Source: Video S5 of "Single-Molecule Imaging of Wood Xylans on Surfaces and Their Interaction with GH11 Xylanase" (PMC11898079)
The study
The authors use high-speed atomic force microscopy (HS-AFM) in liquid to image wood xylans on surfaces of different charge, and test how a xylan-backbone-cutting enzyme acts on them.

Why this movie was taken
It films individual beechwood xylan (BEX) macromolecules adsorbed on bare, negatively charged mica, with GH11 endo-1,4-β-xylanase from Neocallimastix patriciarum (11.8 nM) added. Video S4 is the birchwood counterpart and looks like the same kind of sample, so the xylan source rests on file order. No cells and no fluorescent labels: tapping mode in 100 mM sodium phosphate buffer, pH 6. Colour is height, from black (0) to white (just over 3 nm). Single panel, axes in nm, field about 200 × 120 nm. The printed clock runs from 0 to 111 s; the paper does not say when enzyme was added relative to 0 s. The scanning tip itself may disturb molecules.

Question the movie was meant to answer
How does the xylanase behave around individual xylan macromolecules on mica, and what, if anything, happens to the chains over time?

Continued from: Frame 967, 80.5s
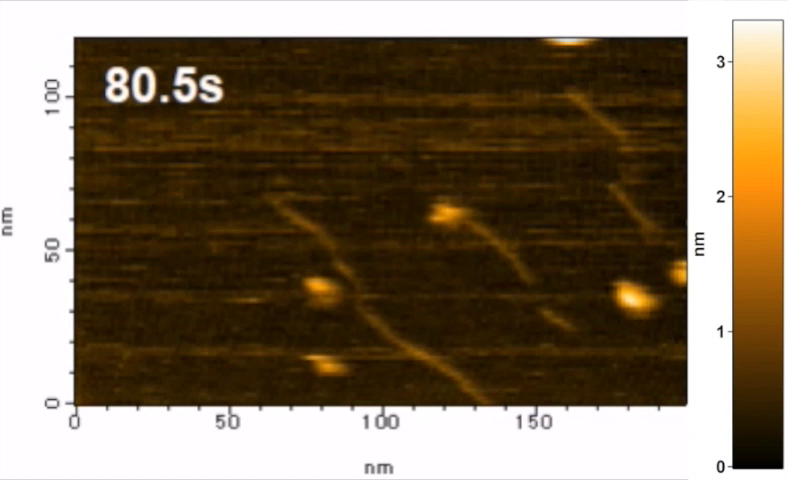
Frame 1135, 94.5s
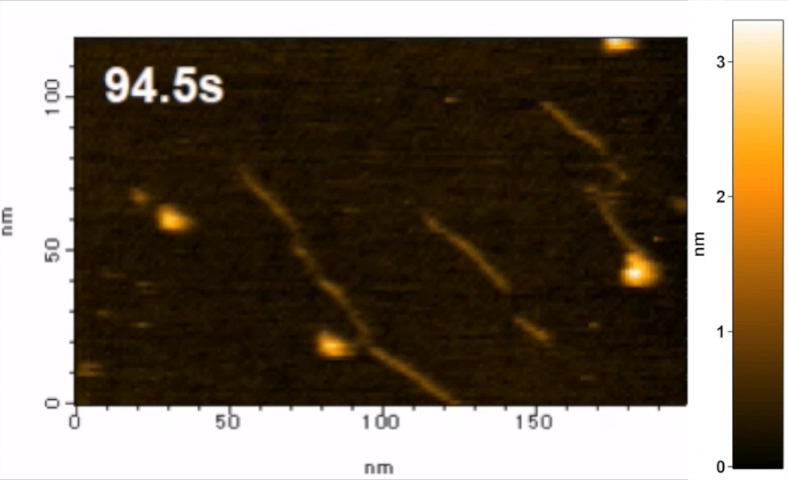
The xylanases now work their way around the far xylan chain, and it still comes through uncut. One enzyme sits on its lower segment at 85.25 s; by 87.5 s it has gone and the xylan beneath is continuous. Another enzyme, held nearby on mica since about 84 s, touches that segment's lower end at 89.75–91.5 s, stands clear of it at 92–93.25 s and caps it again from 93.75 to 94.5 s. The end exposed between contacts is not visibly shortened, so this looks like repeated binding and release. The chain's two segments nearly join at 89.75 s and show a zigzag link at 94.5 s, further support for a mobile tether.

The long strand opens briefly near a small enzyme-like body at 92.25 s, yet is traceable there at 94.5 s with an enzyme against its other side. Its upper tip, faint or missing in earlier scans, now reaches about 10 nm farther, beyond the shared drift. Loose xylan has probably re-settled on mica, so apparent end length is a poor measure of trimming. The neighbouring strand keeps both pieces and its gap.

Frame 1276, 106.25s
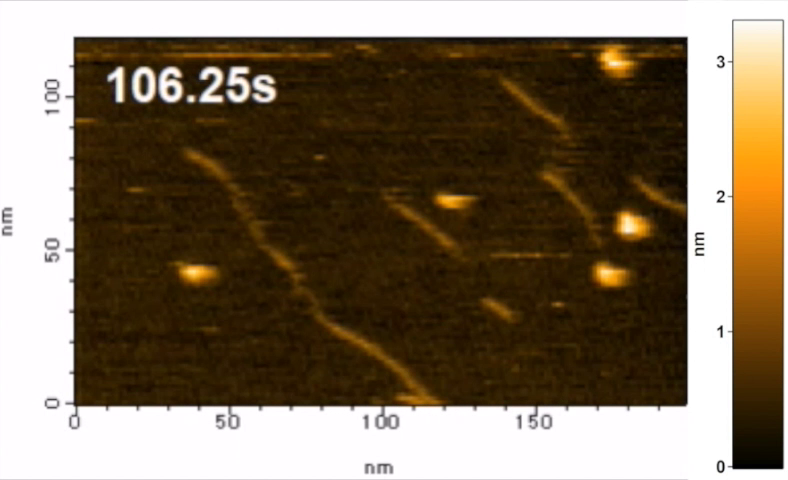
The xylanase capping the far chain's lower end finally lets go, and the xylan end is not shortened. It stays at or just off that end from 94.5 s through 105.75 s, about 11 s. Other enzymes join it around 104–104.75 s, and at 106 s it has moved roughly 10 nm away, leaving two enzymes nearby at 106.25 s. The chain's two segments are linked through 100.25 s, then mostly only by faint loops, again favouring a mobile tether.

The neighbouring strand gives the best hint of change. Enzymes crowd its gap at 100.25–100.5 s, and one then stays on the longer piece's lower end until 103.25 s. When it leaves, that end lies about 4 nm further back than before, some eight xylose units, and is still there at 106.25 s; the gap is then about 7 nm wider. Trimming is possible, because the change follows a long contact, but a loose end that has lifted off the mica would look the same, and this end has briefly retreated that far before.

The long strand's upper tip, covered at 96.5 s, is exposed again and intact; at 101.5 s it is drawn out sideways toward an enzyme-like body, then settles again, so it is a mobile tail. Drift reveals another xylan strand at the far edge; an enzyme on it at 104.25 s leaves it continuous.

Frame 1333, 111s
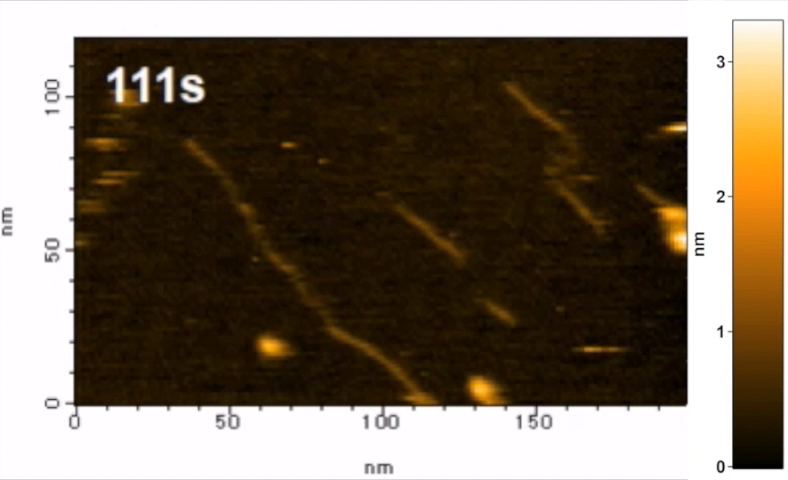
The movie ends with the xylanases still mobile and the xylan still largely whole. The hint of trimming at the neighbouring strand persists without being proved. Its gap narrows from 107 s mainly because the shorter piece's upper end reappears, while the longer piece's lower end stays about 4 nm back in most scans to 111 s. That end does reach out to its former position at 107 s and part of the way at 109.75–110.25 s, so at least some of the missing stretch is probably a loose tail rather than lost.

At the far chain, an enzyme streaks across the upper tip at 110.25 s and is gone by 111 s, leaving the tip unshortened. Its zigzag link comes and goes, strong at 110.5 s and partly present at 111 s, as a mobile tether would behave. Enzymes near its lower end give way to a pair against the strand at the field's edge, while others hop over mica beside the long strand.

The long strand remains traceable over more than 110 nm. Despite many contacts, no lasting cut is established over 111 s. Probably mica restricts how the backbone fits the enzyme's cleft, or side groups block suitable sites. Small losses, or cuts with both ends still adsorbed, cannot be excluded.

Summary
Xylan's β-1,4-xylose backbone lies on mica as strands under about 1 nm high, while 2–3 nm globules, most likely GH11 xylanase, bind, leave and rebind on both chain and mica. Many contacts last seconds or less. One enzyme-like body stayed on the long strand from 11 s to about 39.5 s, shifted back and forth by 5–10 nm without net travel until about 33 s, and left by 40.75 s; the chain beneath was traceable again at 41.25 and 42.75 s. The strand's middle repeatedly frayed and reconnected (15–18, 41–42.75, 45.75–46.5, 64–66 s), so it is probably weakly anchored. Its upper tip lengthened by about 10 nm after 92 s as loose xylan settled. Its lower end always lay outside the field. At 111 s over 110 nm was still in view.

The other chains changed more. The neighbouring strand's gap fluctuated around 8–11 nm until an enzyme sat on the longer piece's lower end from 100.5 to 103.25 s; afterwards that end lay about 4 nm further back in most scans, reaching out again only briefly. The far chain's upper segment shortened in steps from about 38 nm to 30 nm (near 27.5 s), 27 nm (by 48 s) and 24 nm (after 69.5 s) while sliding about 8 nm along its own line; a zigzag link to its lower segment came and went throughout.

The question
Partly. The xylanase behaves as a mobile, reversible visitor, switching between xylan and mica, with no steady processive travel. The long strand stays whole in view, including after the longest contact, so visible cutting there is absent or rare. The neighbouring strand's retracted end, and the far chain's steps near 27.5 and 69.5 s, each follow enzyme contact and could be limited hydrolysis. Loose tails, rearrangement or detachment fit equally well, since ends here also regrow and links re-form. Access rather than a dead enzyme is the likelier limit: in another movie of the study, with thicker particles, one breaks up between about 120 and 156 s, consistent with active enzyme. This movie itself reports no activity, and small losses or cuts with both ends adsorbed go unseen.

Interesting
1. Enzyme residence varies from under a second to about 28 s. The study's enzyme-only movie on bare mica also shows bodies lasting over 15 s among fast streaks, so long stays need not involve xylan. A few tall bodies appear with xylan alone, so not every globule is certainly enzyme. Fairly sure of the variation, less of identity or cause. Compare dwell times for active and catalytically dead enzyme, on and off xylan, on negatively and positively charged surfaces.

2. The long strand's middle repeatedly loosens while its lower half holds. Uneven methylglucuronic acid spacing could set anchoring, although tip force might contribute. Fairly sure of the mobility, unsure of the cause. Vary salt and tapping force, image without enzyme, and remove side groups with an α-glucuronidase.

3. The far chain's upper segment loses over a third of its length in steps, two of them right after enzyme contact, while the segment slides. A folded chain may have passed slack into its link, or pieces may have been cut away. Confident of the change, not its mechanism. Score such steps with active, inactive and no enzyme, and measure released xylooligosaccharides from comparable adsorbed xylan.

